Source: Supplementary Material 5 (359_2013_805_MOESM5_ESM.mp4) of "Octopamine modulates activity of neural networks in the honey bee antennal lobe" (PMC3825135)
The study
The authors image calcium in olfactory projection neurons of the right antennal lobe of living, restrained pollen-forager honey bees, and test what bath-applied octopamine does to background activity and odor responses.

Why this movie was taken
It is one of a set showing responses to odors before treatment, in 1 mM octopamine, in 10 mM octopamine and after wash. Which odor and condition this file shows is not certain. Projection neurons were backfilled with the calcium dye Fura2-dextran (340/380 nm ratio). Single panel: each separate patch appears to be one identified glomerulus, filled with its signal in false color (in the paper's color scale, dark blue is low and red is high); black is outside the identified glomeruli. Odor recordings were made at 5 Hz, with 30 frames before a 2 s odor pulse; 110 frames would be about 22 s if each movie frame is one sample (not stated). No clock, scale bar or stimulus marker is visible in the two frames supplied.

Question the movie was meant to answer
Does the calcium signal in the glomeruli change around odor stimulation, and if so in which ones, in which direction and for how long?

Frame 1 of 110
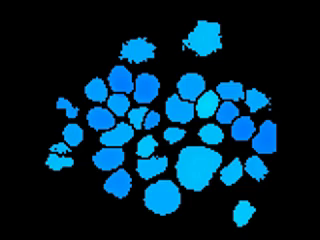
The projection neurons of this antennal lobe are near their resting level, fairly even, with no glomerulus standing out as strongly activated. In the honey bee, axons of olfactory receptor neurons sort into about 160 glomeruli. There they excite the dendrites of projection neurons, while local neurons, many of them inhibitory, link the glomeruli and shape their output. Projection neurons carry the result to the mushroom bodies and lateral horn, so an odor is represented as a pattern across glomeruli. Fura2 was loaded into the projection neurons by backfilling, so each patch reports calcium in their dendrites within one glomerulus, not in receptor axons. Octopamine, released in the intact bee by modulatory neurons linked to arousal and reward, could alter this circuit at several points; which condition this is remains uncertain.

The more than thirty mapped glomeruli all lie in the lower part of the scale. One between larger neighbours is highest, and a few near the lobe's edge are among the lowest. Each glomerulus appears to be scaled to its own pre-odor average, so this spread shows brief departures from that average, from background firing or noise, rather than lasting differences in firing or dye loading. If the movie follows the stated protocol, this is before the odor, and it gives the baseline for judging rises or falls.

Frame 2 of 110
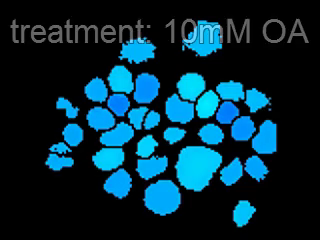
The projection neurons remain near their resting level, but calcium shifts independently from glomerulus to glomerulus. Three medium-sized glomeruli rise slightly, one of them from among the lowest, while a small glomerulus touching that one falls; most others barely change. Because neighbours move in opposite directions, a shared cause such as movement or lamp drift is unlikely to explain all of it. Separate background firing, shaped by receptor input and local inhibition, probably contributes, but one step this small could equally be measurement noise.

The label now gives the condition as 10 mM octopamine, settling what my first note left open. A bath reaches the whole lobe, unlike release from the bee's own modulatory neurons. One likely target is inhibition: in the bee, some GABAergic local neurons of the antennal lobe carry the octopamine receptor AmOA1 (PMC3022584). Without the pre-treatment recording, this activity cannot be attributed to octopamine, and no coordinated odor-like pattern is visible.

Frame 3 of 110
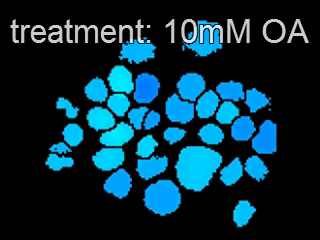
Background calcium in the projection neurons is fluctuating again, now with a regional pattern: several adjoining glomeruli on one side of the lobe rise together. A small glomerulus there goes from among the lowest to moderately high, and two neighbours below it rise clearly. On the opposite side, another very low glomerulus rises while the one touching it, previously the highest, and a neighbour fall. The largest glomerulus barely changes.

My last note stressed independent shifts, but some neighbours evidently change together. Each glomerulus receives its own receptor class, so shared odor input need not explain this; coupling through local neurons is one possibility, and light scatter or slight movement could also make neighbours covary. A low glomerulus bordering the rising group stays low, which argues against a simple regional brightening. All values remain in the lower part of the scale and, by the protocol, the odor has not arrived, so this is probably background activity plus noise. It shows that a single-step rise of this size is no evidence of an odor response.

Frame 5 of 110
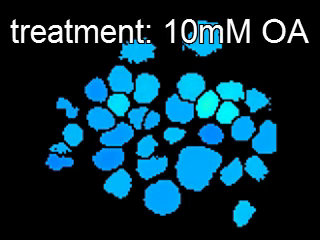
The regional rise in projection-neuron calcium does not last. Most of the adjoining glomeruli that had risen together fall back, the lower ones first and the upper ones a step later, while one small glomerulus among them stays fairly high. The low glomerulus bordering them rises as the lower members fall and then holds its level. This staggered turnover fits separate brief changes in firing better than one movement or lamp artifact, though noise could still contribute.

Across the lobe, three touching glomeruli then rise together, one to the highest level so far. A glomerulus just below them becomes one of the lowest. Lateral inhibition through local neurons could link such opposite changes, but its fall began before their rise, so the trio probably did not start it.

If each frame is one 5 Hz sample, this took about 0.4 s and precedes the odor. Background activity is therefore patchy and short-lived, so an odor response should stand out by lasting longer and rising further.

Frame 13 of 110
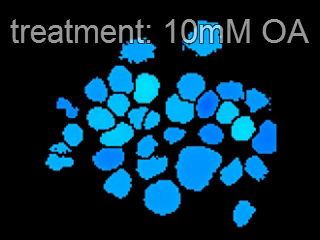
Background activity in the projection neurons keeps shifting between glomeruli without building into a lasting pattern. The trio that had risen together drops within one step. Its former peak member rises again alone later, then falls to among the lowest, so that grouping was transient.

One oval glomerulus across the lobe swings high, low, high and low again on almost successive samples. If these are 5 Hz samples, that is very fast for dye-reported calcium, which usually decays over several hundred milliseconds or more. Such flips are probably largely noise, so I gave too much weight earlier to staggered single-step changes as evidence of firing.

Slower dips are better candidates for real pauses in firing, perhaps from local inhibition. The glomerulus below the trio stays low for several samples before partly recovering, and one near the opposite edge sinks progressively, then returns. The largest glomeruli stay steady, but averaging over more pixels is not the main reason, because some of the smallest are just as steady while medium-sized ones vary most. Quieter projection neurons or better dye loading could explain it. By the protocol, odor is still to come.

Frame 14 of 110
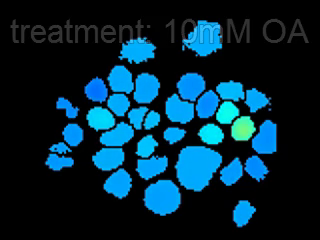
The projection neurons of a cluster of three neighbouring glomeruli on one side of the lobe rise together, and one reaches mid-scale, the highest level so far. That one was already raised a step earlier, as was its upper neighbour to a lesser degree, while the third jumps from among the lowest. Because the adjoining edge glomerulus and the largest glomerulus just below barely change, movement or scattered light is an unlikely sole cause. A burst of firing from receptor input, or coupling through local neurons, is plausible.

This exceeds the earlier fluctuations, so I would not dismiss it as noise, but it is one sample. By the stated protocol, odor is not due until after frame 30. An odor response would require the movie to start later or skip samples, so persistence is the test.

On the opposite side, one glomerulus falls to the lowest level while its neighbour below rises slightly. That drop could be inhibition or noise.

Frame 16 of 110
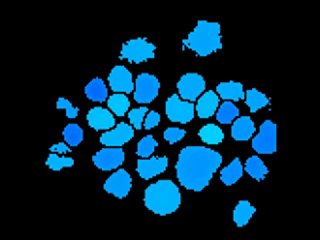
The burst in the projection neurons dies out, so it fails the persistence test I set and is better read as background activity than as a response to a 2 s odor. The glomerulus that had reached mid-scale falls over two steps to baseline, a graded decline that would fit dye-reported calcium clearing after a brief burst. Its upper neighbour stays raised one step longer, then drops to among the lowest, while the glomerulus above that rises only briefly. Such staggered timing could reflect separate bursts or coupling through local neurons. The final undershoot might be inhibition, but one sample cannot separate it from noise. The third member drops and rises again, so it does not follow the same time course.

On the opposite side, three adjoining glomeruli dip while their lowest neighbour rises, then all four reverse. Such a quick, mirror-image flip looks more like noise or slight brain movement than inhibition, which weakens my reading of that glomerulus's earlier drop as possible inhibition.

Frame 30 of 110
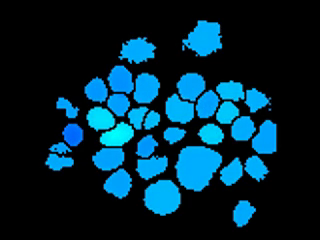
Background activity in the projection neurons now includes a burst followed by a deep pause. Several neighbouring glomeruli on one side rise together, and an oval one among them reaches about mid-scale, then falls to one of the lowest levels so far. Its neighbours dip too but recover first, while it deepens further before returning to baseline. Shared movement could add to the dip, but not easily explain this outlasting. If frames are 5 Hz samples, it stays below its usual level for about six samples in a row, about 1.2 s, so this is a better candidate for real silencing than the earlier one-sample undershoots. Inhibition from local neurons, or reduced firing after the burst, is plausible.

Across the lobe, glomeruli near the edge rise and fall at different times; two touching ones end raised, both having been low recently. By the protocol, the odor comes only after this frame, so that pair is not yet an odor response. The baseline reaches mid-scale unaided, so height alone will not identify one; persistence and timing must.

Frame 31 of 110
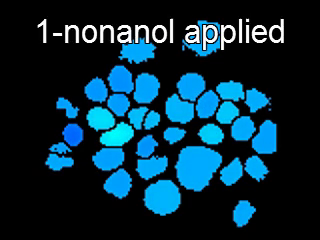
The projection neurons show no response yet: the caption marks 1-nonanol as applied, but no glomerulus visibly changes. Background activity has flickered between almost every earlier pair of samples, so such an exact match across about thirty glomeruli suggests a repeated image carrying the caption rather than a new measurement. It therefore cannot tell us how quickly the neurons respond.

The caption identifies the odor, and its arrival after 30 frames fits the protocol, supporting one movie frame per 5 Hz sample. In the bee, 1-nonanol, a nine-carbon alcohol, must reach the antenna and open channels in receptor neurons before their axons excite projection neurons, so even a real sample here could precede the calcium rise.

The touching pair raised before the odor remains high and a neighbouring edge glomerulus very low. These are starting states, not responses; a rise in the pair must exceed or outlast what is already there.

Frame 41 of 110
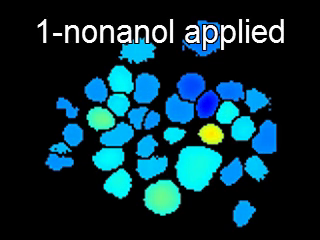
The projection neurons now respond to 1-nonanol: in the first new sample after the repeated image, within about 0.2 s at 5 Hz, most glomeruli rise together. Several neighbours near one edge, and two touching or nearly touching small ones across the lobe, far exceed any background burst. Receptor input probably drives this excitation. It then sorts into a narrower pattern. The edge group drops quickly at first, then more slowly, while the smaller of the two across the lobe keeps the highest level and the large round one declines little. Receptor adaptation and growing local inhibition could both cause this early peak and lower plateau.

Three touching glomeruli go the other way. One falls at once, a second follows and partly recovers, and the third rises slightly before sinking to the lowest level. A separate glomerulus at the lobe's margin also sinks slowly. Lateral inhibition is the likely cause, although the odor could also reduce firing in the receptor neurons that feed them; movement or lamp drift would not easily give such different time courses. In other honey bee recordings about a third of projection-neuron responses to odor are inhibitory (PMC11377060). Of the pair raised before odor, only the upper outlasts its starting state.

At 5 Hz this spans about 2 s, roughly the odor pulse, so persistence after odor is untested.

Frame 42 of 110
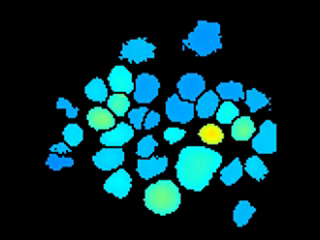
The projection neurons keep most of their 1-nonanol response as the odor caption disappears, while their suppression ends. The small glomerulus with the highest calcium and the large round one hold their levels, so excitation has not collapsed. Lingering odor, delayed receptor shutdown and slow calcium clearance could all sustain it. If the caption stayed on from frame 31, it spans ten new samples after the repeated image, matching a 2 s pulse at 5 Hz.

About two thirds of glomeruli rise. The most suppressed one jumps from the lowest level to the baseline range, its upper neighbour recovers too, and the sinking glomerulus at the margin climbs back. Fading lateral inhibition is plausible. Excitation had appeared in the first new sample under the caption, so release in the first sample after it has a similar delay and could be an offset effect, although one step could still be fluctuation. A neighbour of the small glomerulus rises to mid-scale, as does one in the edge group. Brain movement or lamp drift may add to this widespread rise, but the steady strongest glomeruli argue against a uniform shift. The next samples must show whether the recovery lasts.

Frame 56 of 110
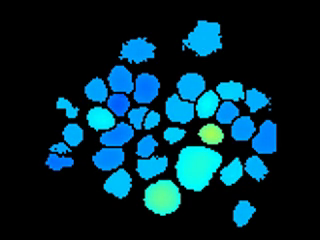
The projection neurons now narrow their response to a few glomeruli whose excitation outlasts the 1-nonanol pulse. The small, most active glomerulus loses calcium over about five samples, then declines slowly, well above the others. The large round one falls only slightly, and the largest of all stays a little raised and steady; the strongest of the edge group settles lower but stays raised. At 5 Hz, this is about 3 s after the caption vanished. Continued firing, from residual odor or slow receptor shutdown, could sustain this, but slow calcium clearance would also look nearly flat over so short a time.

The widespread rise was mostly brief: the small glomerulus's mid-scale neighbour and one edge-group member drop to the baseline range within two samples. The suppressed region, by contrast, stays near its pre-odor level and fluctuates there, so its recovery lasted, as expected if inhibition ended with the odor. A glomerulus near the small active one becomes low for several samples, then partly recovers, while two by the edge group end low. Inhibition or reduced firing after excitation is plausible, but background pauses can look similar.

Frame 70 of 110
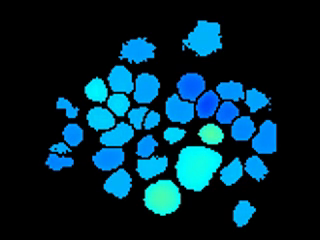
The projection neurons' 1-nonanol response is now mainly a slow after-response in three glomeruli. By the stated 5 Hz rate, nearly 6 s after the odor caption vanished, the round and the small active ones have both drifted down gradually, while the largest barely changes. All three still stand above most others. Residual odor or continued firing could sustain them, and slow calcium clearance may contribute. Clearance need not be slow here, though: in a companion recording of this lobe in 10 mM octopamine, the small glomerulus rose strongly to 2-heptanone and was back at baseline about 1 s later.

The strongest edge-group glomerulus touches the baseline range and rises again repeatedly, but on average it stays slightly raised, so its after-response is fading rather than gone. Its low neighbour returns to the baseline range and then fluctuates, making lasting post-odor inhibition unlikely there.

Beside the small active glomerulus, another briefly reaches mid-scale and returns within one sample, resembling a background burst. Three touching glomeruli nearby then sit low together. Local inhibition is possible, but noise or movement could contribute.

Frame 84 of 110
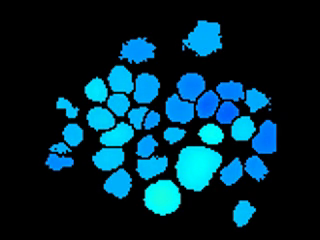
The projection neurons' 1-nonanol after-response keeps fading, but at the stated 5 Hz it is still visible more than 8 s after the odor caption vanished. The round glomerulus declines gradually, as expected from slow calcium clearance or from input tapering off as receptors shut down. The small active one also declines overall, ending below mid-scale. Its small ups and downs on the way are no larger than its fluctuations before the odor, so they are not evidence of renewed odor-driven firing. The largest glomerulus behaves differently: it remains raised by almost the same amount, which is hard to explain by calcium clearance alone and suggests sustained input, unless its own baseline has shifted.

Elsewhere, background activity dominates. The low trio recovers within two samples and is low again at the end, while a neighbour of the small active one reaches mid-scale and stays raised for about four samples. Two edge-group members dip deeply, then recover. These reversals argue against lasting post-odor inhibition there. One small glomerulus at the lobe's edge does stay slightly below its pre-odor level throughout; weak inhibition or slow baseline drift could cause this.

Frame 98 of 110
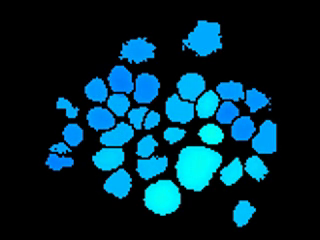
The projection neurons still carry a weak 1-nonanol after-response, more than 11 s after the odor caption vanished at the stated 5 Hz. The round and largest glomeruli barely change, and the small active one ends lower but still above its pre-odor level. It reaches mid-scale for a single sample on the way. Because two neighbours are raised at the same moment, that peak looks more like a shared background burst than renewed odor-driven firing.

One of the low trio rises with that glomerulus and two other neighbours, then plunges and stays low for about 1 s before rising again. Burst followed by pause fits local inhibition or reduced firing after activity, as seen before odor. In the edge group, one member sinks gradually while another drops more abruptly; both recover. Elsewhere, one glomerulus only flashes, while another rises and falls over several samples. Ongoing background activity therefore now surrounds a small odor remnant.

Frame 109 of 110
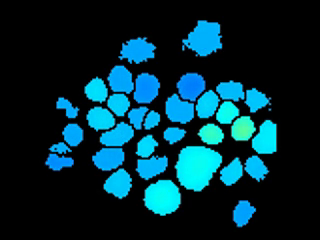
Background bursts in the projection neurons now rival the remains of the 1-nonanol response. Beside the small active glomerulus, three touching glomeruli drop to low levels at different times, then recover in sequence: the oval one rebounds sharply and falls again, while the other two climb over about four samples, the lowest reaching mid-scale. An edge glomerulus joins late. At the stated 5 Hz this is more than 13 s after the odor caption vanished, so a new odor response is unlikely; release from local inhibition or shared local input is plausible. The largest glomerulus nearby barely changes, arguing against movement or scattered light as the sole cause.

The small active glomerulus dips, recovers and in the last sample rises with these neighbours, so that final rise is probably background. Even so, it stays above its pre-odor average throughout, by about as much as the round and largest glomeruli. These three therefore still carry a remnant, clearest in the round and largest because they fluctuate least. The glomeruli suppressed during the odor are near their pre-odor levels, and their remaining dips look like ordinary pauses.

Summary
In the bee antennal lobe, receptor axons excite projection neurons within glomeruli, while local neurons couple and inhibit them; an odor becomes a pattern across glomeruli. Here Fura2 reports projection-neuron calcium in more than thirty glomeruli under 10 mM octopamine, each apparently shown relative to its own pre-odor average. Times assume one frame per 5 Hz sample.

Through frame 30 (about 6 s), background activity flickered: brief bursts, one reaching mid-scale and followed by a pause of about 1.2 s, plus noise. The 1-nonanol caption ran from frame 31, a repeated image, through 41: ten new samples, or 2 s. In the first of these most glomeruli rose together, probably through receptor input. Most edge-group glomeruli then declined while a small and a round glomerulus stayed high, and three touching glomeruli and one at the margin fell below baseline, probably through lateral inhibition. When the caption went, suppression ended within about one sample and the response narrowed. At frame 56 (3 s later) the small, round, largest and strongest edge-group glomeruli remained raised. By frame 109 (over 13 s later) the small, round and largest still carried a remnant, while background bursts rivalled it.

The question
Yes, calcium changes around the odor. Frames 32 to 41 show a broad rise, strongest in the small glomerulus, one of its neighbours, the edge group and the round one, with a fall in three touching glomeruli that ended with the pulse. Most of the edge group's excitation was short; its strongest member faded over several seconds. Frames 42 to 109 show a remnant that declines slowly in the small and round glomeruli and hardly at all in the largest. In companion recordings of this lobe with the same odor, the edge group was weak relative to the round glomerulus before treatment and after wash, and stronger in octopamine, most of all here. That fits a reversible octopamine effect, perhaps through inhibitory local neurons, some of which carry an octopamine receptor (PMC3022584), but one trial per condition cannot prove it.

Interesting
1. Three glomeruli stay raised long after the pulse. Slow calcium clearance alone is unlikely for the small one: in the same lobe and treatment it rose strongly to 2-heptanone and was back at baseline in about 1 s. Lingering 1-nonanol or continued firing fits better, and odor-specific activity after the odor is known in bee projection neurons (PMC11377060). The persistence is fairly sure; its cause is not. Electrode recordings, with odor concentration measured at the antenna, would separate these.

2. Three touching glomeruli fall during the odor at different times. The same three also fall to 1-nonanol before treatment and in 1 mM octopamine, so the fall is probably odor-evoked. Before treatment and in 1 mM, one stayed low after the pulse; here all recovered at once. Lateral inhibition is likely, though reduced receptor input is possible. Repeated trials with and without picrotoxin, which blocks GABA-gated chloride channels, would test one inhibitory route.

3. Close neighbours vary together without odor more than distant glomeruli do, as near frame 14 and in the last ten frames. Local neurons may couple them, or movement and scatter may contribute; confidence in the cause is low. Long odor-free recordings, with motion correction and with antennal input removed, would show whether coupling arises inside the lobe.

